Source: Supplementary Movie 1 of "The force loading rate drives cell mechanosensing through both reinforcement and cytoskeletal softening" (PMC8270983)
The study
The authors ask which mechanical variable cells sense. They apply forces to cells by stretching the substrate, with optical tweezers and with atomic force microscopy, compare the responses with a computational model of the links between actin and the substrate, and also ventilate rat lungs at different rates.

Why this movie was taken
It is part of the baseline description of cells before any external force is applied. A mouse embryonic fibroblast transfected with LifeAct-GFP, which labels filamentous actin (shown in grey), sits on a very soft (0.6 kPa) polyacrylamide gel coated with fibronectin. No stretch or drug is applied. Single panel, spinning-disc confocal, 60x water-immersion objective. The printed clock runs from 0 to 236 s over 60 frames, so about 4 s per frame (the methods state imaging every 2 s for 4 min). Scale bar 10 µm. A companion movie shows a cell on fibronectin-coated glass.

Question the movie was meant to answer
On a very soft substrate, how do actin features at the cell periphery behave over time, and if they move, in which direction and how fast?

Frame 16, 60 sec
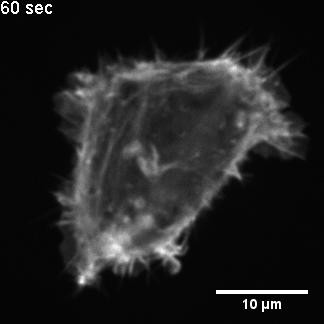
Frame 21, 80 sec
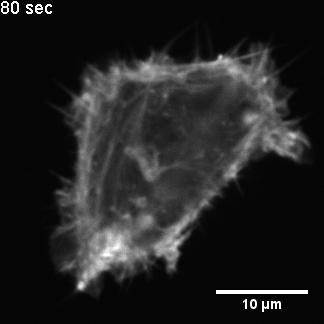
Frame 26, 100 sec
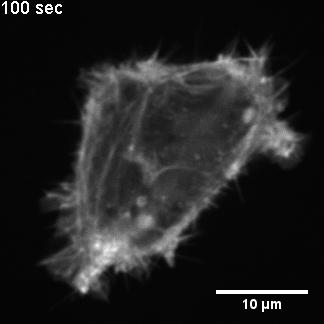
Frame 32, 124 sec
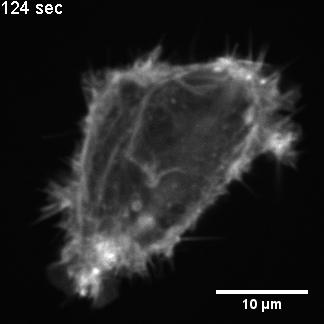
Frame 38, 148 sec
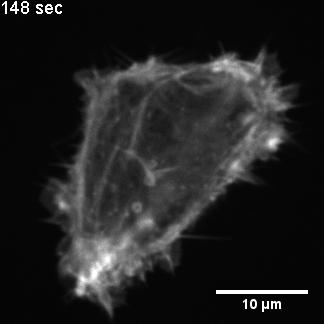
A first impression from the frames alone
The densest actin moves outward over several micrometres, against the inward bias of the rest of the periphery. Seen: from about 44-60 s a bright actin cloud builds up well inside the lower margin. By about 80-100 s it is joined to the corner apex by a diagonal streak. The brightest material then lies progressively nearer the corner (148-192 s) and finally in the rim (208-236 s). By eye the brightest centre shifts about 3-4 µm outward over roughly 175 s, or about 20 nm/s. The notes record only separate steps of about 1 µm. Established: peripheral actin normally flows rearward, so a sustained outward shift is not expected from retrograde flow. Inference: it could be an assembly front or actin wave moving from the interior to the edge, cortical flow converging on the corner, or a polarising event in which the corner becomes a new front or rear.

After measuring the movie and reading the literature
Bright actin moves outward mostly by replacement
In one corner of one fibroblast on a very soft gel, the brightest actin shifts about 4 micrometres outward as that corner spreads, but most of the clumps that make up the bright zone stay put or creep inward, so the shift is mainly a handover from clump to clump rather than actin being carried outward.

What is untested comes first: this is one event in one cell, with no assembly or adhesion marker and no z-stack, so mechanism is inferred.

The first reader saw the densest actin at the lower-left corner move outward by 3-4 µm. That shift is real. The bright centroid moves about 4 µm towards the corner between 44 and 236 s, about 20 nm/s. Drift, fading and repeated frames do not explain it.

It is not one object travelling. The centroid drifts about 1 µm, then jumps twice, at frames 33-35 and 53-55, when a clump nearer the rim becomes the brightest. A fixed-wedge centroid, less sensitive to switching, moves only 1.3 µm.

Does the material move with the bright zone? Mostly not. Of 7 trackable clumps that held the maximum, 2 moved outward, by 0.5 and 0.7 µm, and 5 moved inward. Mean texture flow at the corner is 5-7.5 nm/s inward, and the method recovers an outward shift added to the real frames. The exception matters: in frames 31-40, around the first jump, flow in the brightest windows is close to zero. Minor outward transport or deformation is therefore possible.

Meanwhile the corner spreads. With clock and scale bar masked, its area rises from 54 to 81 µm2 and its LifeAct share from 17 to 24%, while the whole cell gains only 2-3%. This replaces an earlier measurement that cut off the bottom of the corner. Kymographs show inward streaks inside a band whose envelope slopes outward. The simplest reading is a local protrusion in which dense actin builds up progressively farther out. Folding through the confocal plane and an actin wave reaching the edge remain possible; the link between edge and brightness is too broad, and partly built in, to settle their order.

The glass movie speaks against a general rule. Two of 18 sectors there advance without brightness following, and 3 of 18 show bright-centroid shifts of 2.5-4.8 µm without edge advance. Its bright signal is largely stress fibres, so the comparison is imperfect.

The paper reports only inward flow of about 50 nm/s; its kymograph line lies at the upper-right edge, and the supplement shows no flow data. That a boundary can advance over rearward-flowing actin is known in spreading fibroblasts (PMC2535565), and ventral waves advance over stationary actin (PMC3206032). This is a modest new case of known behaviour.

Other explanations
1) Bulk outward transport or cortical flow converging on the corner: mean flow has the wrong sign; 2 of 7 clumps and frames 31-40 allow a minor share. As main cause ~8%. 2) Ventral actin wave from interior to edge: reported speed 1.61 µm/min (~27 nm/s) and stationary material in waves fit; against, no isolated front is seen, the published waves are defined as independent of the cell edge and are infrequent in MEFs. Timing cannot exclude it. ~12%. 3) Dorsal ruffles or folds collapsing through one confocal plane: folds are seen at the rim; fine-texture contrast shows no gross focus change but this is not a z test. ~12%. 4) Unrelated clumps brightening in turn: the two jumps look like this and glass shows similar shifts without protrusion; against, corner area and LifeAct share rise almost steadily. ~8%. 5) Drift, bleaching, saturation: interior drift ~0.4 nm/s, signal -5%, at most ~64 near-saturated pixels. Excluded as cause.

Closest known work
Nearest: PMC2535565 (Alexandrova 2008; opened, passages): in spreading fibroblasts the lamellipodium/lamellum boundary moves forward with new adhesions while actin flows rearward, extending the edge. Same: a pattern advances over rearward-moving actin. Different: adhesions and flow zones imaged there; here only a clump-to-clump handover at a corner on a 0.6 kPa gel. Left as new: that single description. PMC3206032 (opened): ventral F-actin waves; states that actin in waves is stationary and waves advance by treadmilling; independent of the edge. PMC3914813 (opened): model where cross-linking advances the gel boundary against retrograde flow. PMC4167701 (opened): lamellipodia and filopodia of fibroblasts on 7.4 kPa gels; no outward density shift in the passages read.

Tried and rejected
Flat total area from a check: withdrawn, rows below 285 were omitted; corrected in a check (+2-3%). Claim that brightness does not lead the edge: withdrawn, the correlation is broad and partly built in. Bright actin follows the edge everywhere on soft gel: rejected, r falls from 0.87 to 0.81 without the corner and to 0.21 without the two retracting sectors as well. Stage or cell drift: whole-frame correlation suggested up to 0.36 µm, interior windows gave ~0.4 nm/s. Flow method blind to outward motion: rejected by the imposed-shift control. Threshold-60 area: outline breaks.

